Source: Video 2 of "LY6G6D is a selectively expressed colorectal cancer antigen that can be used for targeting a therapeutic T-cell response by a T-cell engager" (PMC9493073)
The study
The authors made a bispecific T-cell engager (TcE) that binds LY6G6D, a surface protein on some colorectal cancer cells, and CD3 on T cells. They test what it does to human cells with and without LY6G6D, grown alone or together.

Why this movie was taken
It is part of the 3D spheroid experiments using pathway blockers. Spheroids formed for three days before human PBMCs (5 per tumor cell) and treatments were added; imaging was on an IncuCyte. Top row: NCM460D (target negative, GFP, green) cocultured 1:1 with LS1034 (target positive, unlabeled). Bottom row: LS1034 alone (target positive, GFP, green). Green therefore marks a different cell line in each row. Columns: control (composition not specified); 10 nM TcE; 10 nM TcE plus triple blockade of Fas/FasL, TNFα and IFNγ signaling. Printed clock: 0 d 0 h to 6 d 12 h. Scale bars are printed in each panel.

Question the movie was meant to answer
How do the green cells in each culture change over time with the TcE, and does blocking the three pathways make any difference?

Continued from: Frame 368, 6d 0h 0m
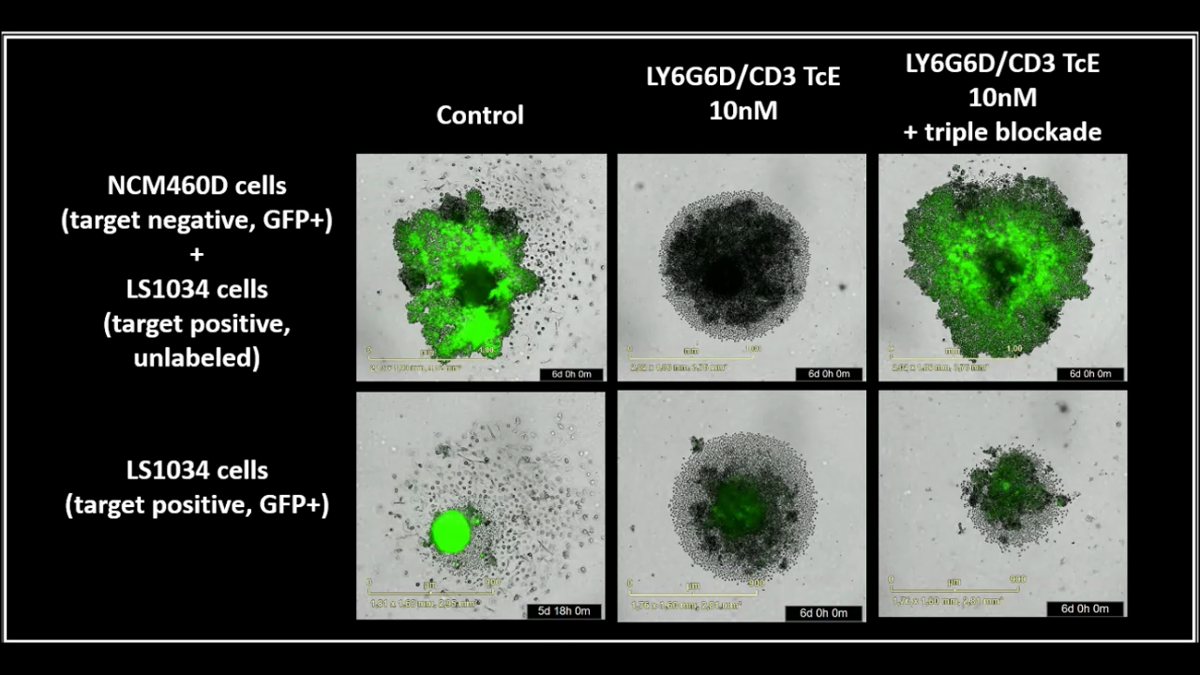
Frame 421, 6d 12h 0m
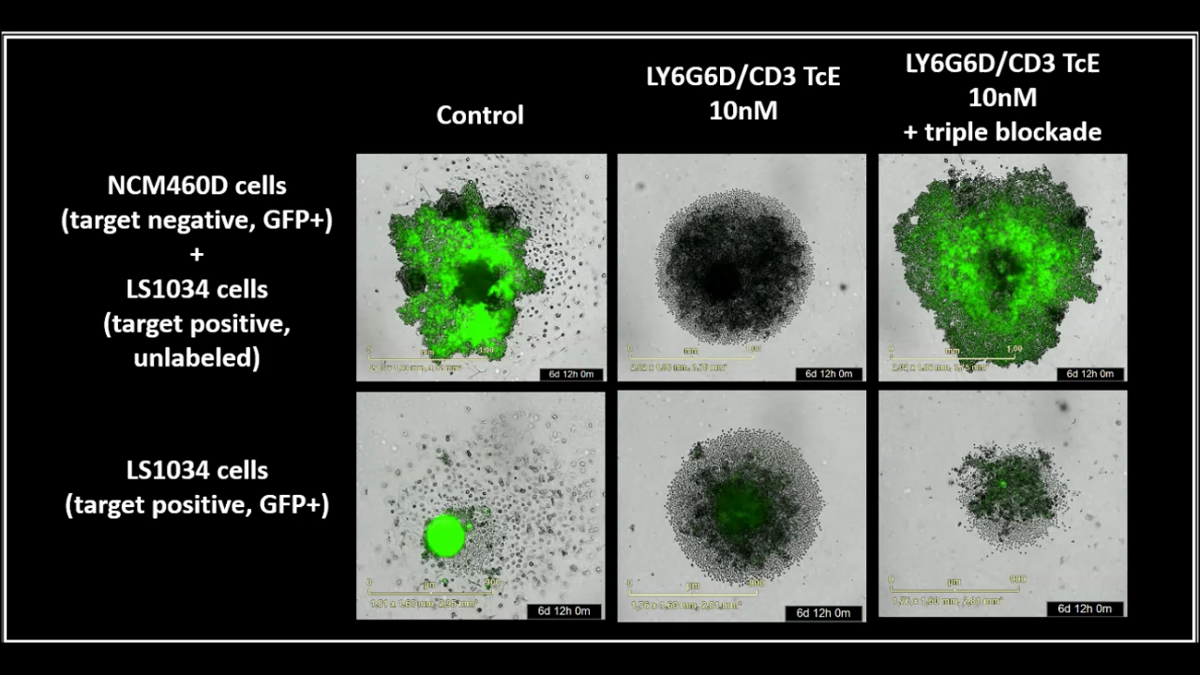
T cells finish breaking up LS1034 even with all three pathways blocked: the patchy core disperses into loose clumps with weak GFP and one small bright remnant. With TcE alone, a dim but coherent core remains under a wider immune-cell carpet, so the blocked well now holds less visible GFP than the unblocked one. The blockade therefore delayed direct killing without preventing it, consistent with perforin and granzymes doing the work. The residual glow with TcE alone could be a few survivors or GFP held in dying cells, and its thicker cover of immune cells makes the two wells hard to compare closely.

The NCM460D bystanders remain protected under the same blockade. Their mass still edges outward and stays brightest around the dark centre, whereas with TcE alone no clear GFP returns, so no outgrowth of survivors is detectable. Bystander loss thus depends far more on Fas/FasL, TNFα or IFNγ than direct killing does, though this movie cannot say which matters. The companion movie supplies a missing comparison: NCM460D grown alone with PBMCs and TcE keeps its GFP and spreads, so its loss here requires LS1034 in the culture. Both controls stay bright, so PBMCs alone do not eliminate either line.

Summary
The TcE is designed to bridge CD3 on T cells to LY6G6D on LS1034, so antigen-negative NCM460D can be harmed only indirectly. PBMCs gathered around tumors in every well by 6 h, so gathering did not require an active engager. With TcE, LS1034 spheroids frayed from about 1 d 12 h, still had a bright core at 3 d 6 h, and fell to about half core GFP by 4 d 6 h; with blockade that level came a day later. Perforin and granzymes probably did much of this, although neither is visible. In mixed cultures, NCM460D GFP became patchy by about 2 d, fell to roughly 30% of its peak by 3 d 6 h, below 10% by 4 d and to traces by 4 d 12 h. Triple blockade preserved a spreading NCM460D mass but only slowed LS1034 loss, leaving weakly fluorescent clumps at 6 d 12 h. From 3 d 12 h a carpet of small cells, probably proliferating T cells, widened around TcE-treated LS1034. Both controls kept bright tumor cells throughout.

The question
With TcE, GFP-positive cells declined in both cultures, while controls stayed bright. Blockade made a large difference for NCM460D, which persisted and spread, and a smaller one for LS1034, whose GFP loss was delayed but not prevented. The movie answers clearly at the level of GFP: 4 d and 6 d 12 h show the bystander contrast, and 5 d 6 h to 6 d 12 h show blocked LS1034 catching up with, then passing, TcE alone. The paper's companion movie shows NCM460D alone surviving and spreading with PBMCs and TcE, and a second mixed TcE well losing GFP on nearly the same schedule, so the loss depends on LS1034 being present. Mechanism is answered only partly: there is one well per condition here, no death marker and no single blockades, and immune cells may mask some GFP.

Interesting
1. Bystanders lost GFP before direct targets: NCM460D reached half its peak at about 2 d 18 h, LS1034 alone at about 4 d 6 h. Compact LS1034 may limit T-cell entry, or its saturated signal may hide early loss; NCM460D may also be especially sensitive. In another engager system IFNγ and TNFα raised FAS and ICAM-1 on bystanders (PMC5570333); in a third the two cytokines together were directly toxic (PMC11967296). The order is clear, the cause uncertain. Test with a death dye, both lines labelled, and recombinant FasL, TNFα and IFNγ.

2. The immune-cell carpet around LS1034 was later and smaller with blockade, yet killing caught up. The pathways may support T-cell expansion beyond what killing requires, and IFNγ signaling in the target can itself aid direct killing by redirected T cells (PMC7902842). Moderate confidence in the difference, low in the cause. Test with dye-dilution counts of T cells and sectioned spheroids to measure infiltration.

3. Blocked NCM460D spread wider than control by 6 d 12 h, about 1.5 against 1.15 mm² of GFP. In the companion movie, without visible PBMCs, NCM460D covered about 1.4 mm² whether or not LS1034 was present, so relief from background PBMC restraint fits better than loss of LS1034 competitors. Low confidence from single wells. Test with blockade without TcE, NCM460D alone with PBMCs but no TcE, and proliferation labelling.

